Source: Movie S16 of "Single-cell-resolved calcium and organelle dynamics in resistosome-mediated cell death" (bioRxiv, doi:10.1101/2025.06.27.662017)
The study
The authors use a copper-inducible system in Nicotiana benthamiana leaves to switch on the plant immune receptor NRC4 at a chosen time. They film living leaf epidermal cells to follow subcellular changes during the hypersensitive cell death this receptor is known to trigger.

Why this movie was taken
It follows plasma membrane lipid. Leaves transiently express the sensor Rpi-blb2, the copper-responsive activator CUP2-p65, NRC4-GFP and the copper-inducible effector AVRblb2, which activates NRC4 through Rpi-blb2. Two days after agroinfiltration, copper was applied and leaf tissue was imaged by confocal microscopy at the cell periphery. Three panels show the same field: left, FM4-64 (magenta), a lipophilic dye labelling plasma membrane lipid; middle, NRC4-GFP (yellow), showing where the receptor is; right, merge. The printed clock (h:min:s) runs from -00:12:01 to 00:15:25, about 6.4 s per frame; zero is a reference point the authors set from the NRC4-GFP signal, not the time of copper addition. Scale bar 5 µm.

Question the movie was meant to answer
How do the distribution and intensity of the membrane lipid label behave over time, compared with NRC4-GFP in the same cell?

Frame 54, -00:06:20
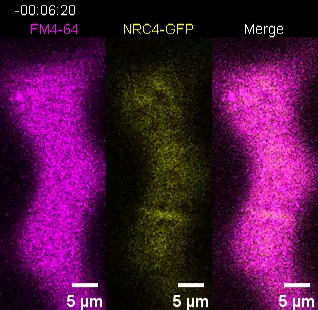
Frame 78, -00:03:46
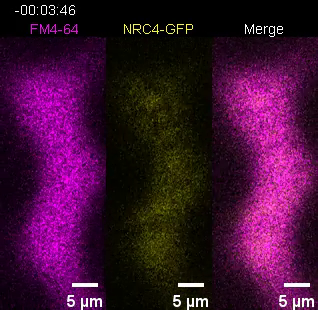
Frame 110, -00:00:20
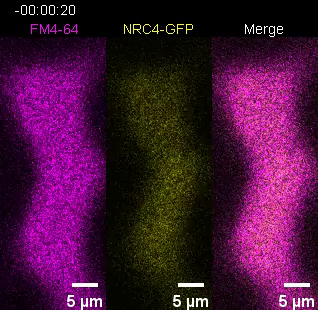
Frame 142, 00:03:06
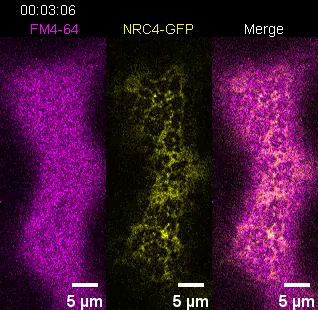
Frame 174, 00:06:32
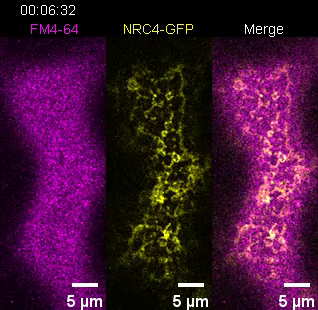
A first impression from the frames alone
The NRC4 haze stops moving before any cluster is resolved. Seen: bands and dark gaps that came and went within about a minute disappear from about -01:31; haze movement falls roughly fivefold by -00:20 without dimming; the first puncta follow at about 00:12. Established: raised cytosolic calcium can arrest streaming in plant cells. Inference: assemblies too small to see may already be admitting calcium, or streaming arrest from another cause lets clusters form and stay fixed. Even spreading of receptor along the membrane could also remove the visible bands.

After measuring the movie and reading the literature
Cell contents stop moving before receptor clusters appear
In the one cell of this movie, drifting bands of an immune receptor fade and stop moving about a minute before the receptor gathers into visible clusters, which fits the halt of cytoplasmic movement that the authors already report with other markers; the cause was not tested here.

What could not be tested comes first. Movie S16 has no calcium or organelle marker, no opened movie blocks calcium or actin, and none omits the effector. The cause is therefore untested here, and no calls remain to look further.

What is seen, in 1 of 1 cell: before NRC4 clusters, its GFP is a diffuse haze broken by bands that drift as cytoplasm streams. These bands fade between about frames 92 and 102, and the haze stays quiet until fixed spots appear at about frames 113-116. Movement variance drops roughly 5-10 fold against the active stretch, less against the calmer first 27 frames, in 3 of 3 regions. The receptor does not dim as this happens and the membrane dye shows no matching change. Adding real earlier movement to the quiet window restores the signal. The observation stands, with corrections: slowing is gradual and complete nearer -01:11 than -01:31, and 2 of 88 earlier windows are about as quiet.

The likeliest meaning is that actin-driven streaming stops. Of 4 other movies with active NRC4, 1 repeats it clearly: in S11 actin and haze slow in the same bins, about 80 s before time zero. S15 was refocused at the critical moment, S3 shows no fall before its clusters, and S6 is too noisy. One S6 region even shows calcium rising with little change in haze movement, so calcium as trigger stays at about even odds from what I measured.

In 1 cell with NRC4-3A, a variant that does not kill the cell, fixed spots build up for about 15 minutes while the haze still moves. That speaks against clusters needing arrest. But the 3A haze later goes quiet too, although the authors report mobile cytosolic RFP after 3A puncta form. Haze movement is therefore not a pure measure of streaming, and even spreading of receptor probably contributes in S16, where texture fades along with motion.

The paper already says this in substance. Organelles stop about 2-3 minutes before puncta, actin cessation is marked beside an NRC4 kymograph, calcium peaks before puncta, and functional resistosomes are proposed to assemble before visible clusters. Fig. 4C shows the haze settling with the mitochondria. Fig. 6, which shows S16, covers membrane dye only. What is left is one number from one cell, a lead of about 70 s, where one sentence places streaming arrest at puncta onset.

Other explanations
1. Even spreading of receptor along the membrane hides the bands while the cytoplasm still streams: about 15% as sole cause. For: authors report membrane enrichment at calcium onset; texture falls along with motion; in S1 haze movement also ends (0.0034 by 55 min) although the authors report cytosolic mRFP still moving after 3A puncta form in S2, so haze movement is not a pure streaming readout. Against: actin stops in the same bins in S11 (1 field). 2. Arrest is needed for clusters to form or stay fixed: about 5%. Against: in 1 of 1 3A cell fixed spots build up while haze still moves, and authors' FRAP shows 3A puncta immobile. 3A may cluster differently from active NRC4. 3. Focus, drift or display: under 3%. 4. Ordinary lull: about 5%; lulls occur (2 of 88 windows), but this one covers 3 of 3 regions and leads straight into spot formation.

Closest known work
Nearest and only paper opened: the source preprint 10.1101/2025.06.27.662017. Same: streaming, organelles and actin stop before visible puncta, around calcium influx. Left as new: only a number, a lead of about 70-75 s in the haze of 1 cell. No PMC paper was opened. Seen as search openings only, so leads rather than tests: PMC10410763 (NRG1 resistosome membrane association), PMC11467418 (atypical NLR, death at the vacuole), PMC9581773 (Sr35 channel), PMC4844389 (calcium-actin review), PMC4591342 (myosin XI and streaming in N. benthamiana; a cytosol flow tracer shares organelle velocities), PMC13596920 (lidocaine slows streaming with F-actin disruption).

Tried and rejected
Focus or drift as cause (FM4-64 flat); duplicate frames (none). S3: no fall before clusters; movement is 0.0111 then 0.0363 as fine-spot correlation rises from 0.23 to 0.64, with earlier values as low as -0.002; sparse and focus-jumping, so inconclusive, but it does not support the finding. S15: by eye bands are gone by about -02:25, yet the metric only reaches 0.0122 and 0.0089 (frames 76-85) against earlier lulls of 0.0034 and 0.0071, and a refocus at about frame 68 disturbs both channels. S6: printed times in a check are half the true clock; topright movement falls 0.0247 to 0.0088 near 60 min as RCaMP rises, but an earlier lull reaches 0.0076. A check sampled the wrong, later window and is discarded. S11: spot onset taken from the authors' time zero, not measured by me.

